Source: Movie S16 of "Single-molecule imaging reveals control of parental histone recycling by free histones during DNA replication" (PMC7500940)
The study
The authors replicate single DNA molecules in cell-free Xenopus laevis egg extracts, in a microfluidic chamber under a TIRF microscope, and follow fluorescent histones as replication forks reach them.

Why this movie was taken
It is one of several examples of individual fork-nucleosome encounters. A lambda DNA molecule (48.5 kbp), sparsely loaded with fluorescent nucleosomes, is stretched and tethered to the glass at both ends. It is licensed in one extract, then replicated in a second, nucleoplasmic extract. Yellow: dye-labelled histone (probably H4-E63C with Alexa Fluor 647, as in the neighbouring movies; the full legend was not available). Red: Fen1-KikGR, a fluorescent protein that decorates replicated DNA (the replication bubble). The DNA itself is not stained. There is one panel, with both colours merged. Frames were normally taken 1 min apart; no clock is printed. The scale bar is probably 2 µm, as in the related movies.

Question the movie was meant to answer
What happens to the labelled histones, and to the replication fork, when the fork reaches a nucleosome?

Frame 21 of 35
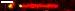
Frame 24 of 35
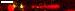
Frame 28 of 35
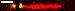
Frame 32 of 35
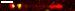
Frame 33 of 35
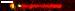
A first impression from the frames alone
A nearly fixed boundary divides the bubble into two Fen1-KikGR domains. Frames: a bright terminal domain begins at about the same place in frames 22, 24-27 and 32, within a few tenths of a µm, although the bubble grows and the left part fades and refills. In frame 32 everything on the fork-histone side of it is dark. In frame 35 the contrast reverses, and the terminal domain is the dimmer one from about the same boundary. It lies about 1 µm rightward of the first Fen1-KikGR patch, so it is probably not the origin itself. Inference: a surface pinning point would let one side leave the TIRF field while the other stays lit; alternatively, Fen1/PCNA occupancy changes in chromatin domains. The notes describe the dropouts but not a recurring boundary.

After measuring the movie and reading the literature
A recurring brightness step in replicating DNA
In one filmed DNA molecule, the glow marking newly copied DNA changes brightness at nearly the same spot in 12 of the last 15 frames, the part behind the right-hand fork being the brighter in 11 of them; the cause is untested, and uneven movement of the tethered strand through the thin lit layer is only the likeliest of several.

The cause cannot be settled here: a DNA stain, a second TIRF angle or a PCNA channel is needed, and none is in the files. What follows is one molecule.

Fen1-KikGR turns a replication bubble into a red bar. The first reader saw a recurring step inside it. A fit finds a clear step in 12 of 15 late frames, at 48-52 px (SD 0.2 µm), while the right tip advances about 0.9 µm; the terminal side is the brighter in 11 and the dimmer in frame 35. Frames 28 and 34 lack it and 23 is marginal. Independent noise gave so tight a set in 0 of 1,800 simulated movies, although that null has no memory between frames.

Several measurements narrow this. Colour is compressed in 16-pixel blocks and x=48 is a block edge, so the sharpest edges, in frames 21, 26 and 35, are partly codec. The fitted border is off the grid in 10 of 12 frames, and the published kymogram of the same molecule, Fig. 4E, shows the frame-32 gap. The border drifts with the tip, slope 0.72. My first reading, that the two sides vary independently, does not hold up: without frames 32 and 35, correlation with the middle is still 0.76 at x=52, and low correlation between nearby columns is found in 7 of 8 other molecules. The stable step itself is found in 1 of 6 others.

As to cause, frame 32 is most telling: the middle fades for one frame and returns, while both histone spots, the far-left Fen1 patch and the right end stay lit. Brightness varies less towards the right end (CV 0.43 to 0.18). Inference: the middle of a tethered strand moves through the evanescent field more than the part near its anchor, about 45%. The authors mention fluctuations in general. Against it stand the reversal in frame 35, jitter that is not monotonic, and the poor repeat. A Fen1/PCNA gradient tied to the right fork is a serious rival at about 30%; simulated slopes do not separate it. Fixed occupancy domains stay possible but weak, 8-10%.

The source paper plots the dropout without remark. I found no mention of the step in the passages, Figs 3, 4, S5 and S6. New is only the measured recurrence in one molecule. Caution for users: brightness within a Fen1 bubble should not be read as Fen1 load without a height control.

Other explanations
(1) Fork-linked Fen1/PCNA gradient moving with the right tip, about 30% (raised). For: drift with the tip; right side already brighter by frame 20; low-correlation points in S10, S15 and S16 lie a few pixels inside the right end, though tip growth alone can cause that. Against: slope below 1; border at 50 and 48 in frames 33 and 35 when the tip is furthest out; reversal in 35. Simulated slopes overlap (fixed 0.22±0.46, moving 0.82±0.40, quality 75).
(2) Fixed occupancy or chromatin domains, about 10%. For: recurring position. Against: loss and return across roughly 4 µm within a minute (frame 32); temporal independence weak without frame 35.
(3) Compression blocks as whole cause, about 10%. For: steps at 48 and 32; 16-px grid in the movies. Against: edge at 49-52 in 10 of 12 frames, present in luma, and Fig. 4E shows the frame-32 gap.
(4) Independent random Fen1 noise, about 5%. Against: 0 of 1,800 simulations, though that null has no frame-to-frame memory, so slow noise is not excluded.

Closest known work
Nearest: PMC7500940, the source paper, opened by passages. Same: the molecule is plotted in Fig. 4E, the frame-32 gap is visible, and strand fluctuations are stated in general. Left as new: only the measurement that the brightness step recurs at one place in 12 of 15 frames of this molecule. PMC8056035, opened by passages: reviews Fen1-mKikGR imaging; nothing on internal brightness steps there. PMC10827553, opened by passages: bulk PCNA unloading in Xenopus extract; background to the occupancy rival, no spatial data. PMC6381796, opened, keywords absent. PMC4534484, search result only: PCNA kept in the wake of forks without Elg1 in yeast. The original Fen1-KikGR method paper (source reference 23) was not read.

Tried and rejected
Compression edge as sole cause: rejected, though it sharpens some frames. Independent frame-by-frame noise: rejected by simulation. Illumination or focus failure in frame 32: rejected. Fixed versus fork-following border: tried, simulated slopes overlap. Two temporally independent halves: my first reading, now withdrawn, because it depends largely on frame 35 and low nearby correlation is common in other molecules. Pinning from sideways jitter: suggestive only. JPEG quality near 75 is an estimate.

